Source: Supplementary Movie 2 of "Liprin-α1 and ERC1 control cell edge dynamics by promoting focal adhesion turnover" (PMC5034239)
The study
The authors work on liprin-α1 and ERC1, two interacting scaffold proteins involved in the motility of normal and tumour cells. They use truncated forms of liprin-α1 and siRNA silencing to ask what these proteins do to cell migration, invasion and the adhesions that hold cells to the matrix.

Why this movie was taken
It belongs to a set of four comparing cells that express GFP alone, full-length GFP-liprin-α1, or one of two GFP-tagged liprin-α1 fragments. This one is the full-length protein. A human MDA-231 breast cancer cell, plated on fibronectin, was cotransfected with GFP-liprin-α1 (green) and mCherry-zyxin (red, a focal adhesion marker). Single panel, live laser scanning confocal, 63x objective, 48 h after transfection. The stated acquisition is 60 min at one frame per min, but this file has only 15 frames, so the interval between the frames shown is uncertain; no clock is printed. Scale bar 10 µm.

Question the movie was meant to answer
How do focal adhesions behave over time in a cell expressing extra full-length liprin-α1?

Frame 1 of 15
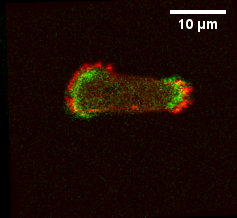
This MDA-231 cell grips fibronectin through integrins, whose cytoplasmic tails recruit the proteins that link them to actin. Zyxin joins adhesions as they mature under actomyosin tension, so mCherry-zyxin marks mainly adhesions that bear load. To move, a cell must build adhesions beneath new protrusions and dismantle older ones. Liprin-α1 is a scaffold that, in other work, gathers with ERC1 near the protruding edge and promotes adhesion turnover there. The movie asks whether extra full-length liprin-α1 changes how long adhesions last and where they form.

At the start the cell is stretched between two anchored ends about 23 µm apart. Zyxin packs into short, nearly continuous adhesions around the broad, rounded end and into thicker clusters at the narrow end, while the flanks between them carry only a few streaks, as expected if tension runs along the cell's length. GFP-liprin-α1 concentrates at both ends, mostly in a band just inside the zyxin rim with limited overlap, so it appears to occupy a zone beside the adhesions rather than their core. At one corner of each end it reaches the margin where zyxin is sparse, possibly a site of protrusion. One frame cannot show which end leads, or whether both are competing.

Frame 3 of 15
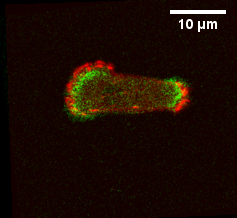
The narrow end is beginning to give way while the broad end keeps its hold, the first hint that the broad end leads. The tip of the narrow end has drawn in by about 0.8 µm over two frames. Its zyxin clusters shorten mainly from the outer side, while their inner borders and the adjoining liprin-α1 band barely move. This looks more like adhesions being dismantled at their distal ends as the membrane retracts than like intact plaques sliding inward under tension, though sliding could contribute.

At the broad end, one stretch of the rim now has two rows of zyxin, the outer one slightly farther out than before. The cell has probably built new adhesions ahead of older ones after a small advance. The liprin-α1-rich, zyxin-poor corner also bulges outward slightly, supporting the idea that it is a protrusion. The flank streaks persist almost in place, so adhesion remodelling so far is concentrated at the ends, where liprin-α1 is also enriched; that is only a correlation.

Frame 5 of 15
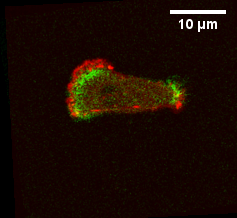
The narrow end is now losing its grip unevenly, and the cell tapers toward it as its outline draws in. The tip has retracted by almost another 1 µm. One of its two zyxin clusters thinned and then faded to a faint patch overlapped by liprin-α1, while the other contracted into a compact corner spot, which probably bears much of the remaining load. Zyxin leaves adhesions when tension falls, so its loss could mean either disassembly or unloading before disassembly. The liprin-α1 band has now shifted inward too, so it follows the retracting edge, which does not show that it causes the release.

At the broad end, the upper rim has advanced by about 0.4 µm. Zyxin fills the new margin while the older row persists behind it, strengthening the case for stepwise adhesion building. This advance is local: the end face has drawn in slightly, and so has the liprin-α1-rich corner, weakening my earlier reading of that corner as a sustained protrusion.

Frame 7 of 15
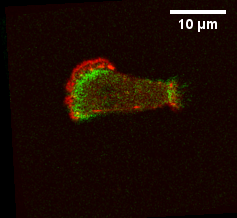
The cell looks polarised, with the broad end as its front and the narrow end as the end that has given way, but the retraction has now stalled. The narrow tip drew in by another 0.7 µm in the first of these two frames and then stopped. The compact zyxin spot fades to a weak streak, so it was a short-lived anchor. A small zyxin spot brightens at the opposite corner, perhaps as load shifts there. The liprin-α1 band moves inward by about 0.7 µm with the edge. Faint wisps of liprin-α1 with a trace of zyxin remain outside it, probably retraction fibres: membrane tethers still stuck to fibronectin.

At the front, the end face reverses its earlier withdrawal and advances by about 0.4 µm, with zyxin filling the new margin. Along the upper rim, the outer zyxin row becomes more continuous while the inner row stays almost in place, as expected of adhesions fixed to the matrix. Liprin-α1 still lies mainly behind both rows. Zyxin also extends around the formerly liprin-α1-rich corner, so that corner may be gaining load-bearing adhesions. The mid-flank streak holds, but the streak nearer the broad end is losing zyxin, so remodelling is not confined to the two end faces.

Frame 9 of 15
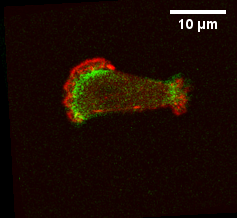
The narrow end spreads again after its stall, so it was not a committed rear: the cell is now extending both ends. Over two successive frames its margin fans outward by about 1.4 µm, and patchy new zyxin fills it, most densely at the lower corner where the last anchor had faded. Probably, lamellipodial protrusion restarted there and its new adhesions quickly came under load. The liprin-α1 band hardly moves in the first of these frames and then follows by only about 0.4 µm, so the margin outruns it and the zyxin-outside arrangement seen at the front is restored. The wisps lay in the zone that zyxin then filled, so the end may have re-spread along retraction fibres, though early protrusions are possible.

At the broad end, the face and lower corner creep out by roughly 0.3–0.5 µm with zyxin at the edge. Along the upper rim the outer zyxin row persists. The inner row, next to the liprin-α1 band, dims slightly toward the end face but holds or brightens along the top, so lying beside liprin-α1 is not enough to make an adhesion dissolve. The flank streaks stay put.

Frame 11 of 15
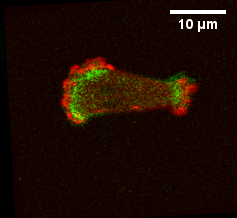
The narrow end consolidates its renewed protrusion while the broad end's face stops advancing, so extension is now mainly one-sided. Zyxin at the narrow end changes from diffuse patches to dense clusters at the lower corner and in a new spike on the end face, which reaches about 1.5 µm beyond the previous tip. The spike begins as faint radial streaks and then fills in, as expected if young adhesions mature once actomyosin pulls on them. The liprin-α1 band now follows outward by roughly 0.7 µm, and liprin-α1 still extends past zyxin at the upper corner. It therefore tracks the end in both retraction and advance, which fits a scaffold tied to the edge region rather than to fixed adhesions.

At the broad end, the smooth outer zyxin row breaks into clumps with a notch in the upper rim, where the margin has probably retracted locally and its adhesions disassembled. The inner row behind it stays bright. Measured against the mid-flank streak, the end face holds its position, while zyxin wraps farther around the lower corner. The flank streak nearer the broad end keeps dimming; the other holds its place.

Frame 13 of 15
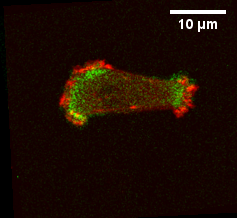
The broad end is now giving up ground along its upper part while the narrow end keeps advancing, so neither end is a fixed front. Along the upper rim and upper half of the end face, the margin draws in by roughly 0.5–1 µm, while the lower half of the face holds. Zyxin in the outer row thins first, and its clumps then disappear, leaving the older inner row beside the liprin-α1 band. That row stays in place and does not weaken, so the outer adhesions probably disassembled as the edge retracted rather than sliding inward. The younger adhesions have gone first, and the ones closest to liprin-α1 have survived. The lower corner instead bulges slightly, with zyxin and liprin-α1 overlapping.

At the narrow end, the spike tip creeps out by about 0.6 µm relative to the mid-flank streak, and the margin below it advances by nearly 1 µm and fills with toothed zyxin clusters. Zyxin fades from their inner side, and liprin-α1 becomes more prominent there, consistent with adhesions turning over from behind as new ones form ahead. Whether liprin-α1 drives that loss remains untested here. The mid-flank streak persists, but the one nearer the broad end has lost much of its zyxin.

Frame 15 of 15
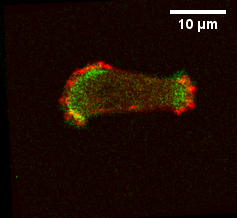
The narrow end's advance has nearly stalled and its face is flattening. The spike tip and lower corner draw in by about 0.3 µm, while the margin between them still edges forward by 0.2–0.3 µm, and the zyxin clusters condense into a narrower rim. The liprin-α1 band shifts outward by 0.3–0.5 µm into space vacated by zyxin. It may be following the flattening face, or catching up with the previous advance as adhesions disassemble from their inner side.

At the broad end, the jagged upper clumps resolve into a thinner, smoother zyxin arc: the last outer adhesions dissolve while the older inner row brightens and its gaps fill. On the end face, one dense cluster splits into a small outer spot and an inner patch beside liprin-α1. At the lower corner, outer zyxin dims and liprin-α1 wisps reach past it, while two zyxin spots inside the liprin-α1-rich zone brighten. Adhesions can therefore strengthen where liprin-α1 is dense, which argues against a simple rule that its arrival dissolves them.

The mid-flank streak still persists, but the one nearer the broad end has lost more than half of its zyxin since the start, so adhesion remodelling is concentrated at the liprin-α1-rich ends without being confined to them. Whether extra liprin-α1 speeds it requires comparison with many GFP-only cells.

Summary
This MDA-231 cell holds fibronectin mainly at its two ends, where zyxin marks load-bearing adhesions at the margin and GFP-liprin-α1 forms a band mostly just inside them. Real time is uncertain; if 15 frames span the stated 60 min, each interval is about 4 min. The narrow end loses zyxin and retracts until frame 6, stalls, then re-spreads by frame 9 with patchy zyxin, which condenses into clusters and a spike by frame 11. Meanwhile the broad end builds an outer zyxin row ahead of an older one (frames 3–9). That outer row breaks into clumps (11) and is lost as the upper rim retracts (13–15), while the older inner row survives. By frame 15 the narrow end has nearly stalled, with zyxin in a thinner rim. The cell shortens from about 23 to 21 µm, then lengthens to about 25 µm. Against the mid-flank streak, the broad end finishes about 1 µm and the narrow end about 0.8 µm beyond its start, so the cell spreads without clearly travelling. Coupling of protrusion, tension and adhesion assembly probably explains this cycling, but force was not measured.

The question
Partly answered. In this cell, adhesions at the ends are dynamic. They dissolve as the narrow end retracts (frames 1–6), reform as it re-spreads (8–11), and fade on their inner side while new zyxin appears ahead (11–15). At the broad end a second, outer row forms, fragments and disappears. One flank streak persists throughout; the other, nearer the broad end, loses more than half of its zyxin. Liprin-α1 is enriched where most remodelling occurs, which is correlation only. In the companion GFP-only cell, adhesions at the protruding lobes also fade and reform. Its zyxin pattern is as stable as this one from frame to frame and somewhat better preserved over four frames, but both patterns are largely lost by seven frames. One cell of each kind cannot show whether extra liprin-α1 accelerates turnover, and coarse sampling prevents reliable adhesion lifetimes.

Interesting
1. Liprin-α1's position does not by itself predict adhesion loss. At the narrow end it moves into space zyxin vacates (frames 11–15), but at the broad end the zyxin row beside it outlives the outer row, and zyxin spots brighten within the liprin-α1-rich lower corner. In other cells KANK1 recruits cortical complexes containing liprins to adhesions (PMC4995097), so the band may mark adhesion surroundings rather than dissolution. The arrangement is clear, its meaning uncertain. Test: faster two-colour TIRF with cross-correlation, plus acute recruitment of liprin-α1 to adhesions.

2. The narrow end retracts, then re-spreads, and as it advances the broad end first also extends (frames 7–9) and then gives way along its upper rim (11–13). The ends may compete through shared tension, or each may fluctuate independently. The reversals are certain, coupling a guess. Test: traction force microscopy, or local laser release of one end while tracking the other.

3. Two zyxin streaks on the same flank have different fates: the one away from the liprin-α1 bands keeps its zyxin through frame 15, while the one nearer the broad end steadily fades. The survivor may be sustained by tension along the cell, or spared from edge-associated turnover. The difference is certain, its cause unknown. Test: photobleach zyxin there and at the ends, with and without myosin inhibition or liprin-α1 silencing.

